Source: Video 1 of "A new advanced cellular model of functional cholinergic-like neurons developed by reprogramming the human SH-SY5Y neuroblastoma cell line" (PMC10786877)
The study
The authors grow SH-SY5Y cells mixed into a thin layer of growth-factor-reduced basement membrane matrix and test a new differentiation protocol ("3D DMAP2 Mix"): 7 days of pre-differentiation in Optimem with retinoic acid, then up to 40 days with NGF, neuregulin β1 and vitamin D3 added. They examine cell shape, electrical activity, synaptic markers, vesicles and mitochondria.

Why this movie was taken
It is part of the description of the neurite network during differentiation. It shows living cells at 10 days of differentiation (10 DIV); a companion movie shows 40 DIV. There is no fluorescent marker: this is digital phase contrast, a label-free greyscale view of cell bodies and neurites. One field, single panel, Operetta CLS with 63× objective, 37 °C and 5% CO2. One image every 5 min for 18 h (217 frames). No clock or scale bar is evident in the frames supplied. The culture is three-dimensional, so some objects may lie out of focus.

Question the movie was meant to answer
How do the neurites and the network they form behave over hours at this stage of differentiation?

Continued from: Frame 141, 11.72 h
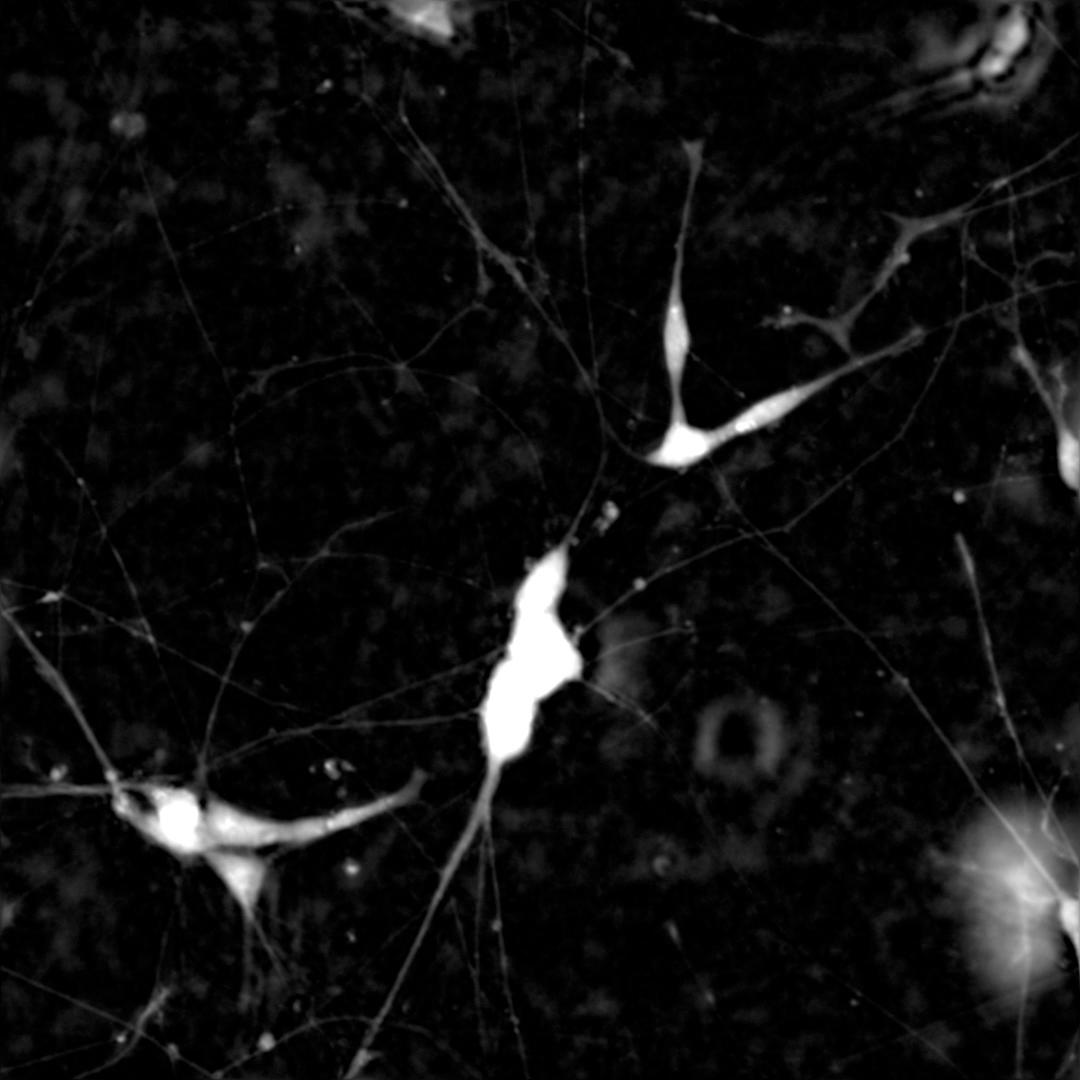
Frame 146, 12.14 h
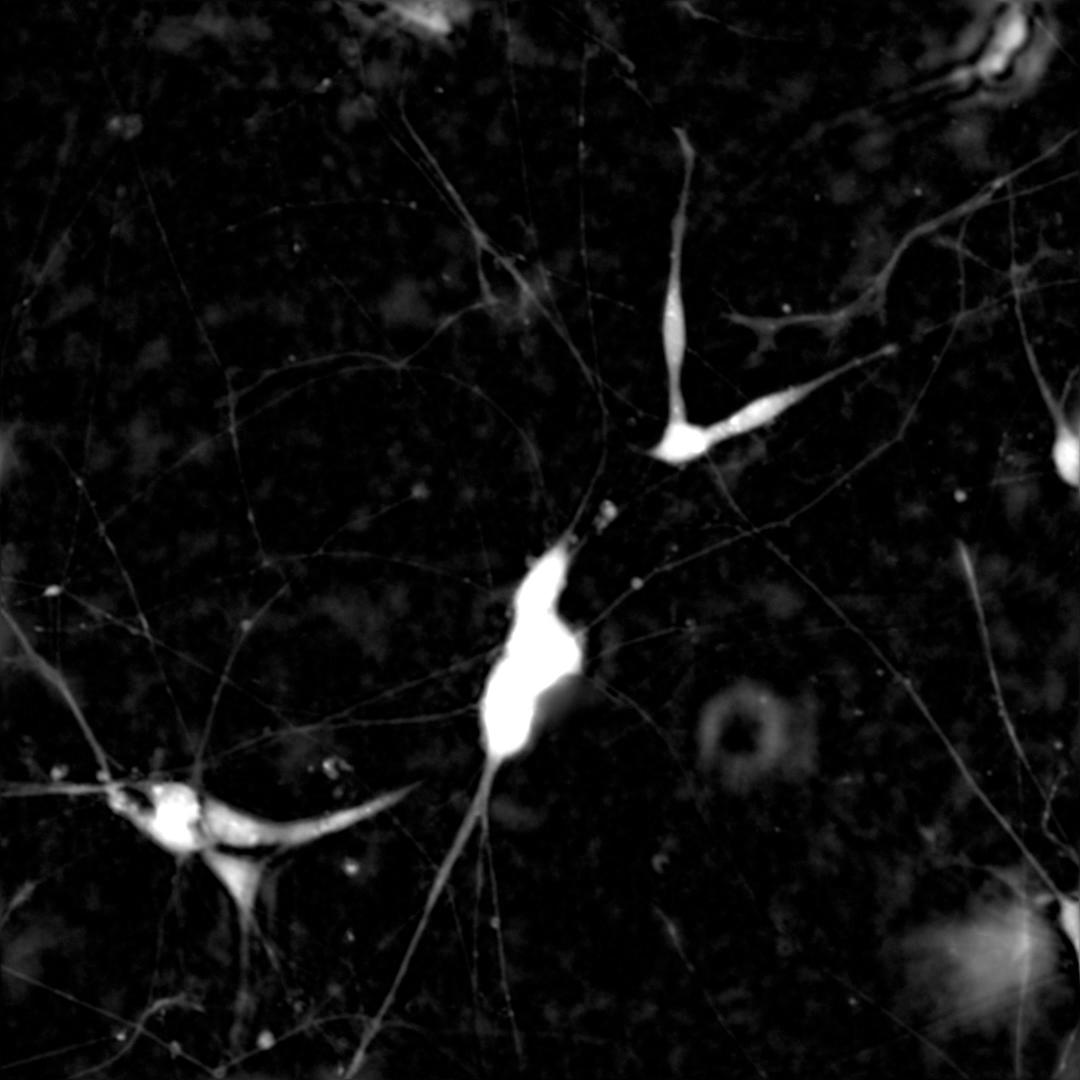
The turned growth cone has chosen a new course again, and material from behind seems to feed it. Its forward arm shrinks away by about 11.9 h, while the side protrusion aimed at the upper process becomes the leading shaft and lengthens, much as in its first turn. The swelling that followed it spreads along the shaft by about 11.97 h as the kinked segment smooths. This supports active membrane over passive cargo; the following cone has probably merged with the shaft.

The multipolar cell now shows a clear seam through its soma, dividing a rounded body from a second one that carries the lateral process and a lower neurite. It is probably two closely apposed cells, though a thinned stretch of one soma could look similar.

The lone soma pair's lateral tip withdraws further. Its upper process keeps its reach, and the spindle inside becomes longer, perhaps as cytoplasm flows distally, without clear body movement.

On the rising neurite of the multipolar pair, the side branch thins to a beaded thread, so the straight continuation I described did not last. The upper cell's travelling swelling opens into a fan of fine filaments, more like a growth cone than a cargo bolus. The star-shaped branch point's sideways branch appears to reach a neighbouring neurite, though overlap remains possible.

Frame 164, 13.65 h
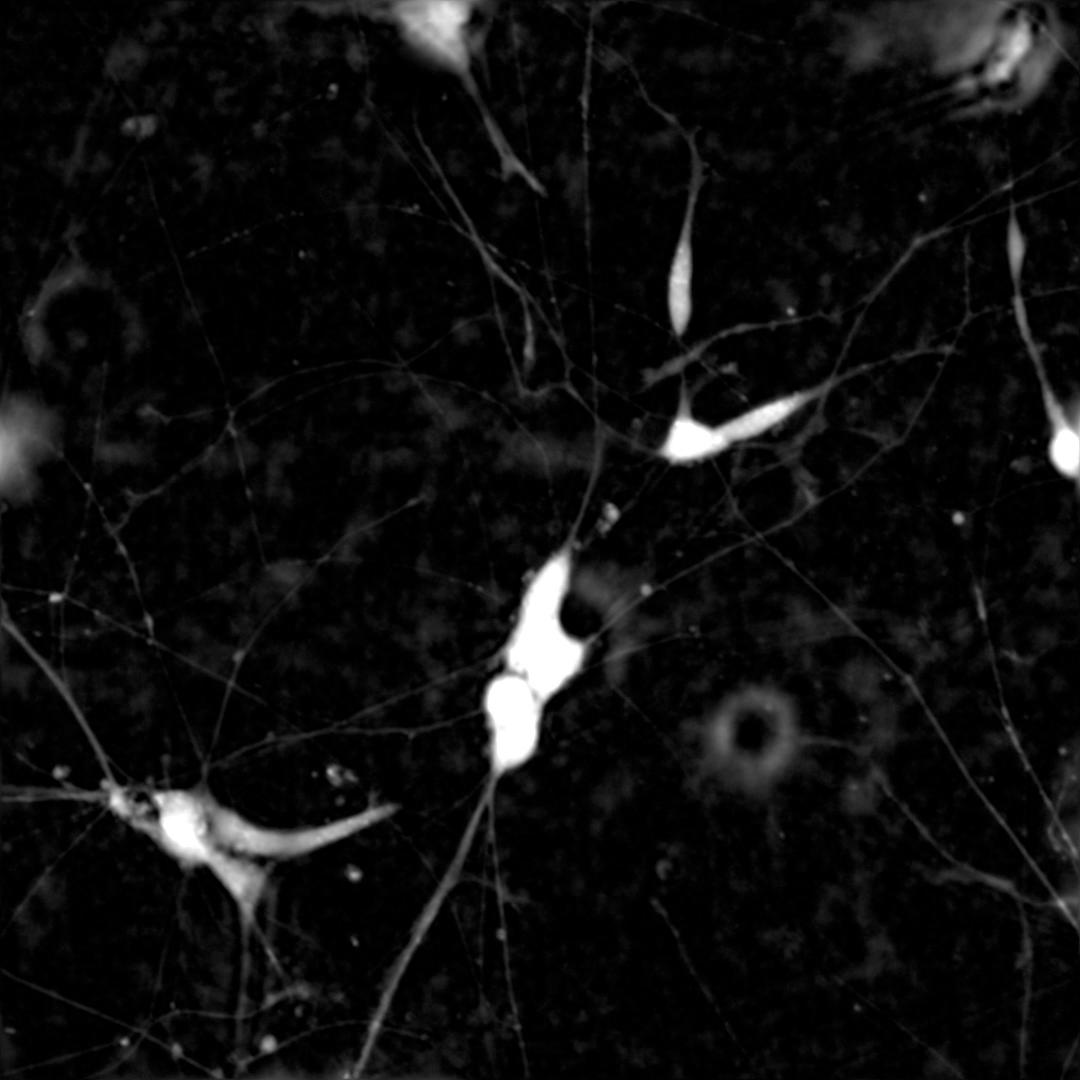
The turned growth cone has split into two arms, and the lone soma pair's upper body is beginning to leave the pair. One arm nears the upper body, bends down and crosses the link behind it by about 13.5 h. The other grows toward the lateral body from about 12.3 h, passes it by 12.8 h, and spreads into fine branches beneath it, which meet or overlap neighbouring neurites. In mouse hippocampal neurons, branches formed by growth cone splitting tend to collapse soon (PMC8714070), so neither arm need last.

The upper spindle moves outward while its link thins to a thread by 13.65 h. This supports somal translocation over a cytoplasmic bolus, though no nucleus is visible. Its leading process withdraws until about 13.14 h, then re-extends beyond its earlier reach. The lateral process also lengthens.

A new neurite grows beside the lower edge cell, whose soma has slipped out of view. From about 12.4 h it advances nearly three soma lengths into open matrix, led by a faint, spread growth cone, and overlaps the rounded out-of-focus cell; depth prevents calling this contact.

Another cell, now well inside the right edge, swings its neurite and carries a swelling out along it. The upper cell sends out a forked process by 13.40 h. In the central group, the lower soma becomes distinct, through either rounding or reduced overlap.

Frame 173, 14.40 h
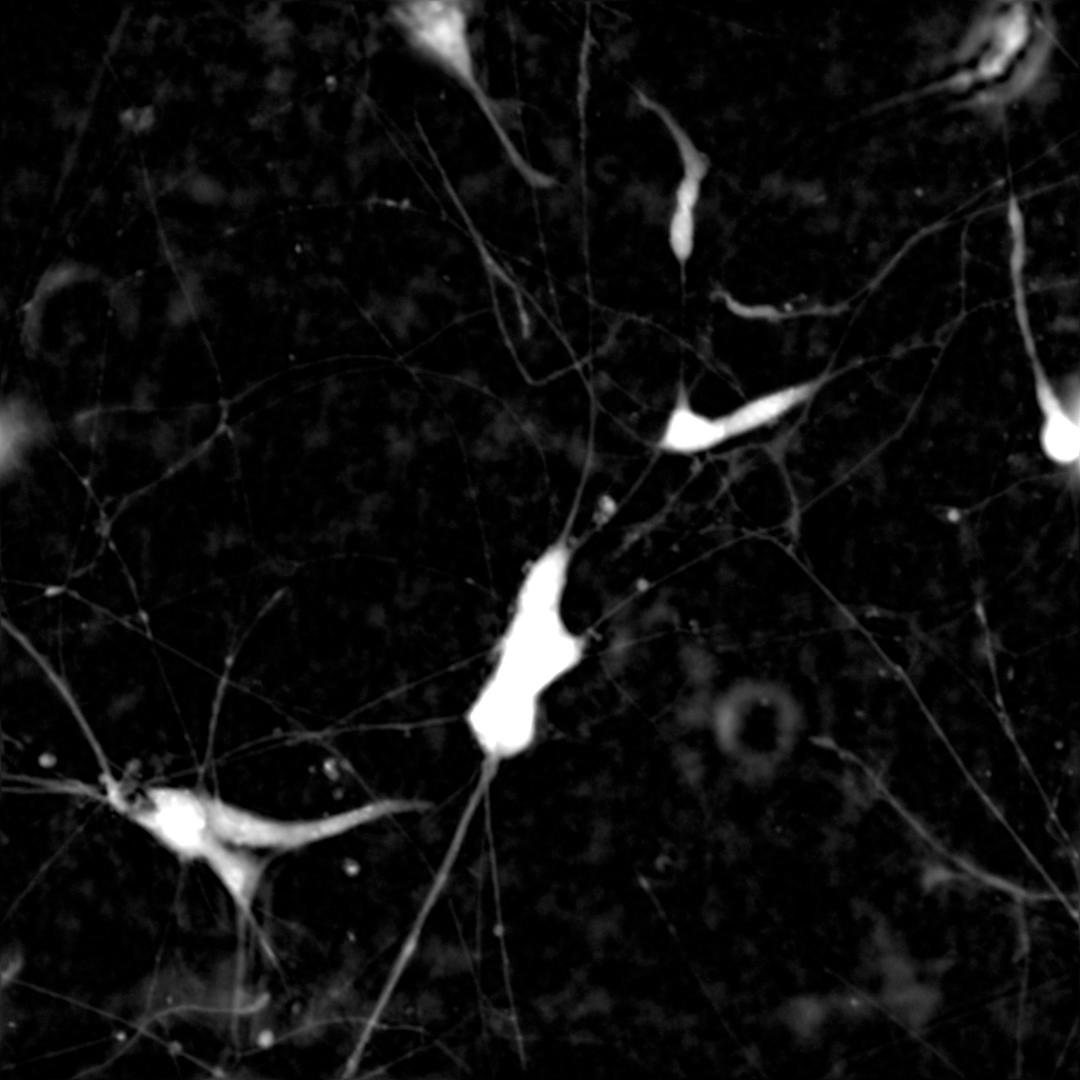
The lone soma pair's upper body keeps translocating outward, now about one and a half of its own lengths from the soma behind. Its leading process shortens and thickens as the body follows, while the trailing thread lengthens but persists. This fits contraction and microtubule motors drawing the cell forward faster than its tip grows, though neither is visible. Separation remains incomplete.

The turned growth cone's two arms part in fate. The one beyond the thread withdraws slowly at first, forms a blunt swelling by 14.07 h, then recoils within minutes and curls by 14.40 h, probably as adhesion fails and contraction gathers shaft material. The arm beneath the lateral body lasts: its fine branches reorganise, one extending toward the central group and another to the long neurite, with contact unproven.

The multipolar cell's rising branch retracts substantially and thickens, while its lateral process gains modestly. The lower edge cell's new neurite thickens, but its visible tip no longer overlaps the out-of-focus cell. In the central group, the boundary between somata disappears by 14.07 h without visible division, so the lower soma's distinct outline was transient.

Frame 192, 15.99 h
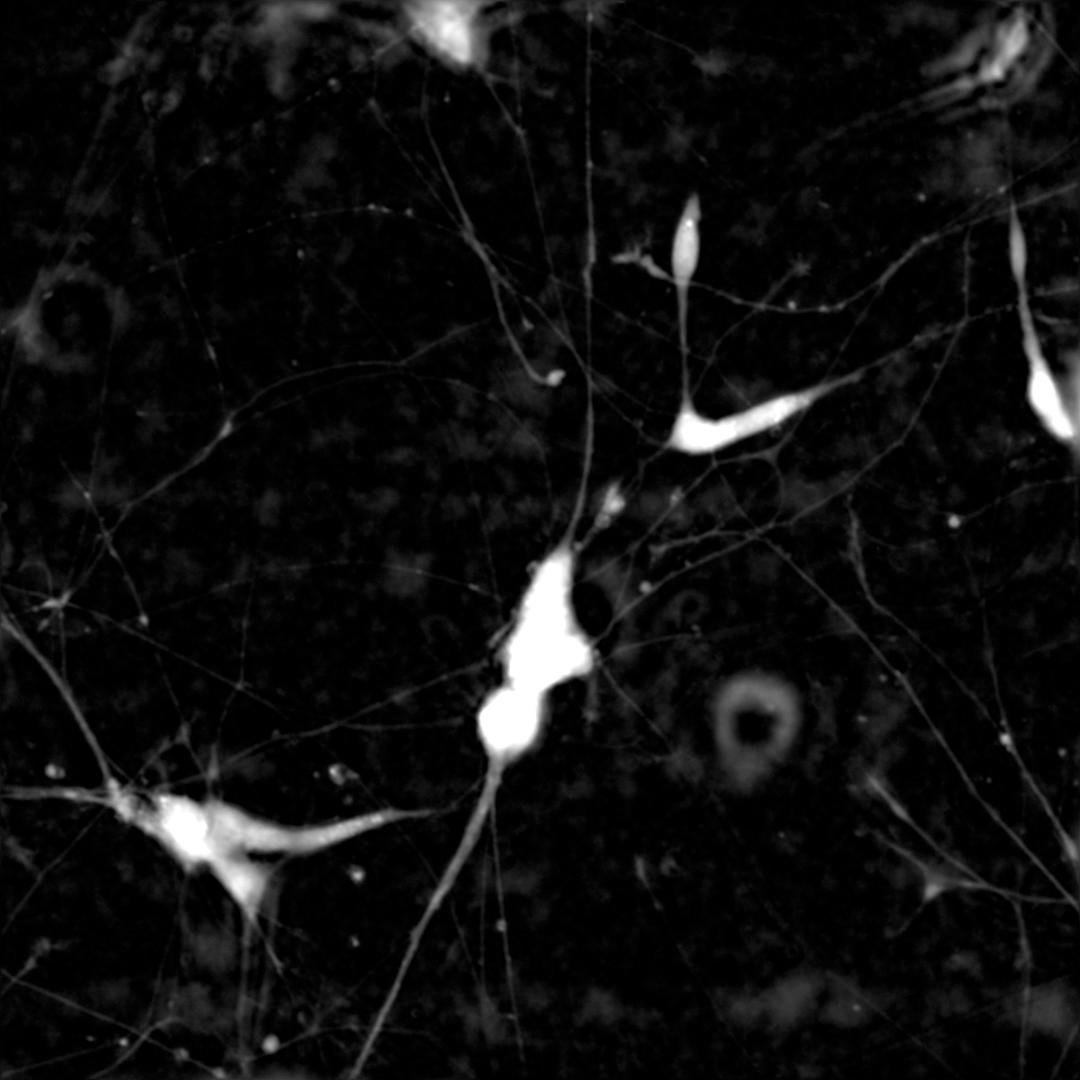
The lone soma pair's upper body has lost its lead, so translocation has stalled short of separation. Its leading process withdraws steadily until only a short taper remains, and the body rounds into a compact spindle and slips back by nearly half its length after about 15.0 h, while the trailing thread thickens. Front adhesion probably failed while the rear link still pulled, with material draining backward. My expectation of departure was premature.

The turned growth cone's collapsed arm recovers. It re-extends from about 14.6 h, crosses the trailing link again by 15.1 h and later splays, while its thickened shaft thins, as if gathered material were redeployed.

The central group's lower soma becomes distinct again from 15.49 h and rounds without losing its thick process; no division is visible.

The lower edge cell's new neurite shortens. Its older, cone-tipped neurite also withdraws, to a bright bead low on its course, while a finer process that seems to branch from it climbs toward the pair from about 14.8 h, stalls after 15.24 h, then gains again. The right-edge cell's soma stretches into its neurite by 15.99 h, perhaps starting translocation.

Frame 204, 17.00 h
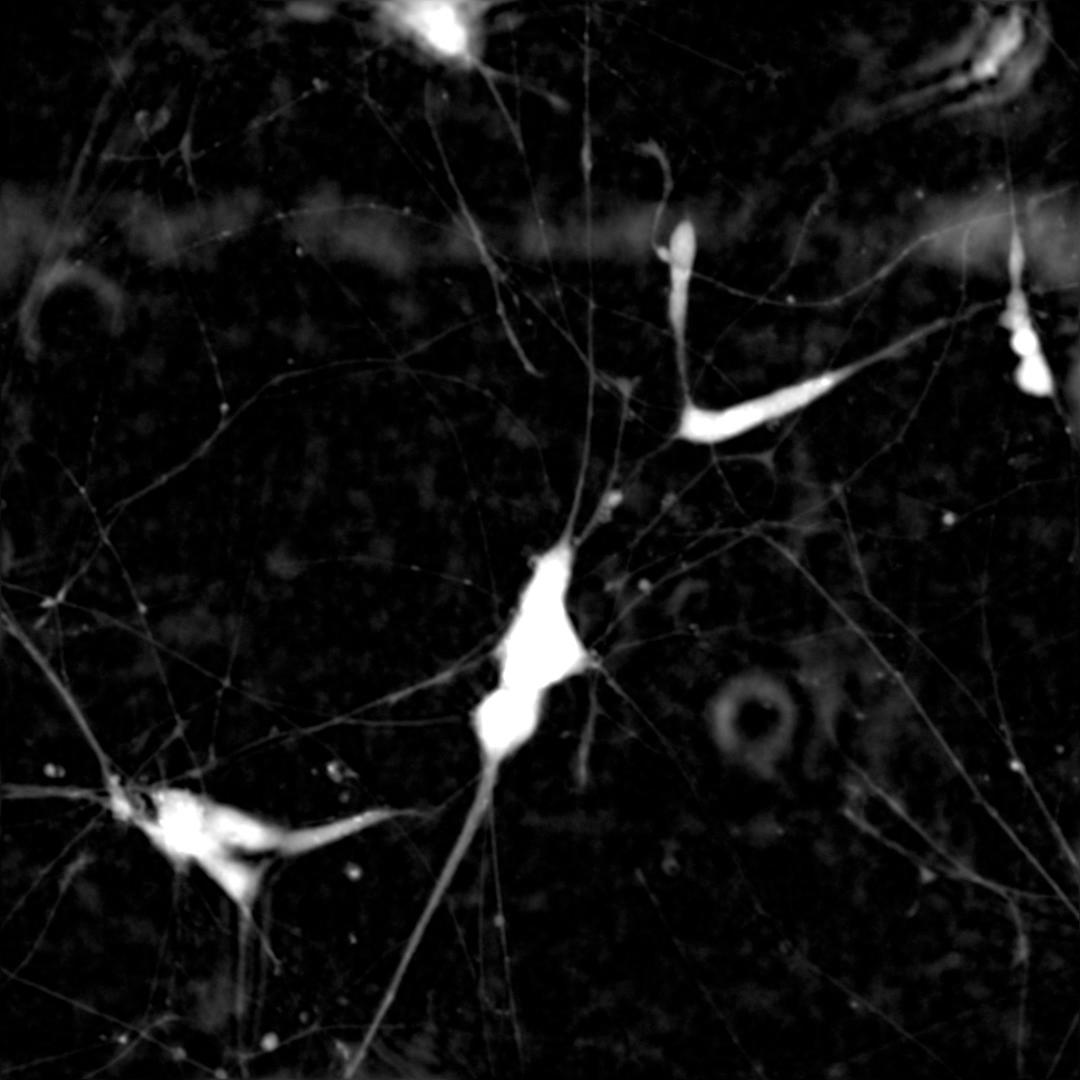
The right-edge cell is moving its body into its neurite, supporting somal translocation. Its soma advances along the shaft, most clearly by 16.33 h, and narrows into two linked lobes by 16.49 h, while a thin process remains behind. Actomyosin could be squeezing the soma forward, but without a visible nucleus the constriction's cause is uncertain.

The lone soma pair moves unequally. Its upper body slips back and material spreads into the trailing link, now thicker, which fits continued draining after lost front adhesion. Its lateral body stretches outward as its leading process thickens.

The turned growth cone redirects again: it curls toward the upper body's tip by 16.49 h, then extends quickly past it, ending hooked. Beside the central group, a swelling sends out a new process tipped by a splayed growth cone, so outgrowth remains active. The climbing process meets or overlaps the curved neurite by about 16.49 h and stays there, possibly a holding contact, though depth leaves this unproven.

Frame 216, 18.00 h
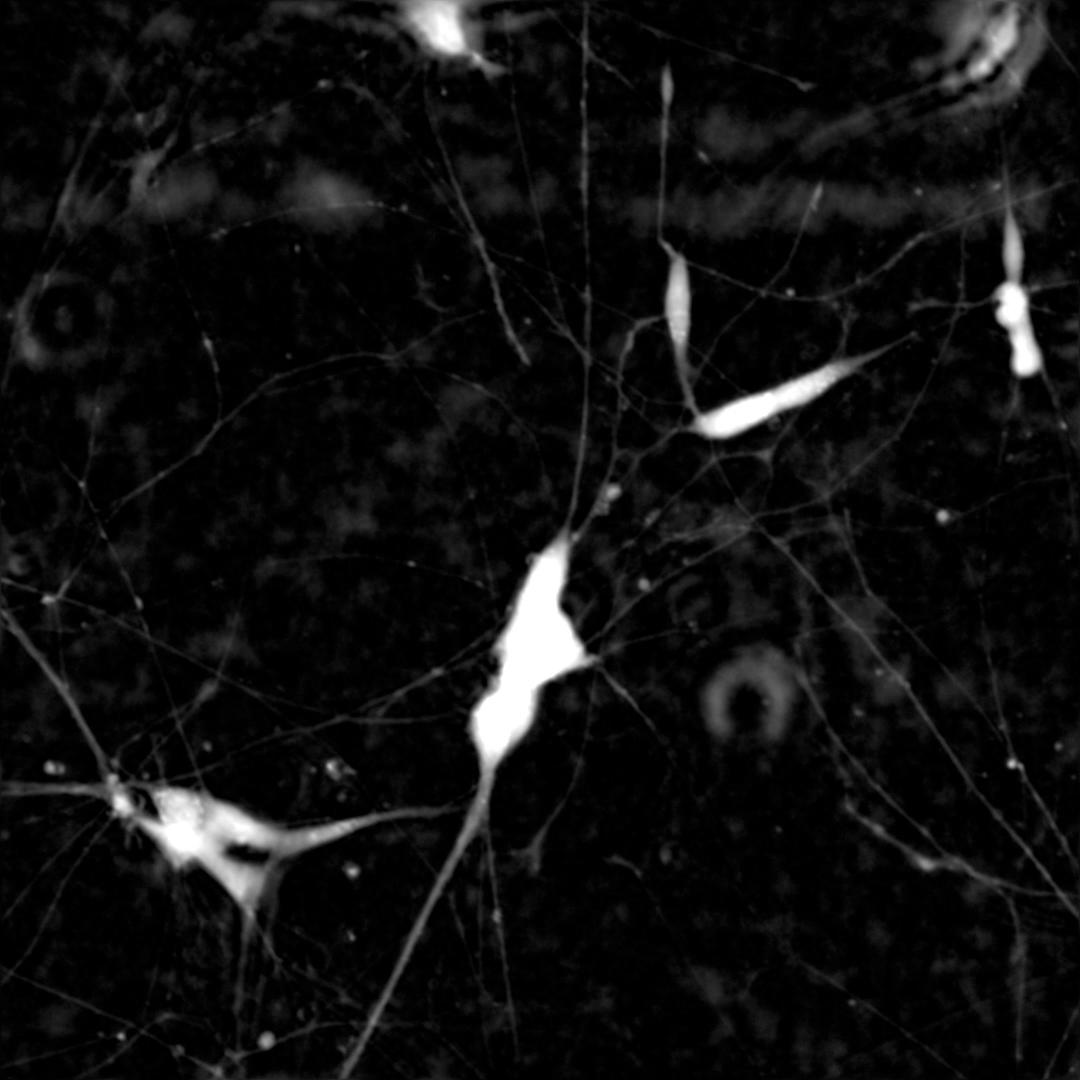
The network ends the movie still remodelling, with local gains and losses while its long shafts persist. The turned growth cone extends rapidly until about 17.5 h and pulls its curved, hooked shaft straight, then holds; this fits firm tip adhesion under tension. The growth cone beside the central group climbs, bends sharply and appears to reach the pair's upper body by 18.00 h, although contact and synapse remain unproven.

That upper body slips farther back and becomes a spindle, so its outward translocation has partly reversed. The lateral body's leading process reached toward the right-edge cell, but withdraws from 17.50 h as the body compacts and its rear creeps outward; its earlier thickening did not signal lasting advance. The right-edge cell gains only slight ground while its lobes redistribute, perhaps through changing actomyosin constriction.

The multipolar cell's lateral process again meets or overlaps the central group's thick neurite, as its filament had at about 10.5 h. Beneath that group, the neurite with a splayed growth cone keeps extending, so outgrowth remains unfinished.

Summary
At 10 DIV, SH-SY5Y cells probe the matrix with growth cones, while longer shafts, probably supported by microtubules, hold much of the network together. Free tips extended, collapsed and regrew over minutes to hours. The multipolar cell's lateral process collapsed by about 1 and 3.4 h, thinned to a thread near 8 h, refilled from its base at 8.3 h, and met or overlapped the central group's thick neurite at about 10.5 h and again by 18 h.

The lone soma elongated by 5.7 h; its outer half rounded by 6.9 h, split into two lobes by 7.7 h, probably by mitosis, and regrew long neurites by 9 h. Spindle-shaped bodies entered these from 9.6 h. The upper one moved outward at 12.4–14.4 h, then stalled and slipped back.

Another growth cone entered at about 7.1 h, turned twice and split into two arms after 12.3 h. One recoiled by 14.4 h and re-extended strongly by 17.5 h; the other spread beneath the pair. A further cell came in at the right edge from about 10.5 h and moved its soma into its neurite, fastest at 15.7–16.5 h. Contraction and failing adhesion probably explain many reversals, but neither was measured.

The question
The movie answers the question partly. The network is dynamic at its tips and more stable along its shafts: the lower edge cell's diagonal neurite, even after its soma leaves view, and the thick neurite below the central group persist from 0.00 to 18.00 h. Other neurites are remodelled, including the multipolar cell's rising neurite, which is largely lost by 18.00 h. The turned growth cone (9.46, 12.14, 13.65, 18.00 h) shows redirection, splitting and new outgrowth, and somata also move within their processes.

One field, no tracing and no markers leave net growth, neurite identity, true contacts, synapses and signalling unresolved. The 40 DIV companion movie shows a much denser mesh in which spindle-shaped bodies still shift, but it is a different field and cannot show how this network matured.

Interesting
First, a probable division occurred within the network, with neurites rebuilt within about an hour. Some cells may still cycle at 10 DIV. I am moderately sure; two spindles and a compact soma were distinct at 10.6 h, but only two bodies at 18.00 h, so the third cell is uncertain. A live DNA label with a FUCCI reporter would test division, cell number and cycle exit.

Second, bodies travel into neurites and back, often out of step with the tips. This could be reversible somal translocation; confidence is moderate, since cytoplasm could also move as a bolus. Nuclear and centrosome labels, with low-dose myosin II or dynein inhibition, would test it.

Third, the multipolar cell's lateral process stopped collapsing once its base thickened at 8.3 h. A seam that is clear by 12.1 h suggests two apposed cells, so a second cell's body or cytoplasm may have spread into the process and steadied it. Confidence is low from one process. A membrane label with nuclear and tubulin markers would show whose process it is and whether microtubules entered first.

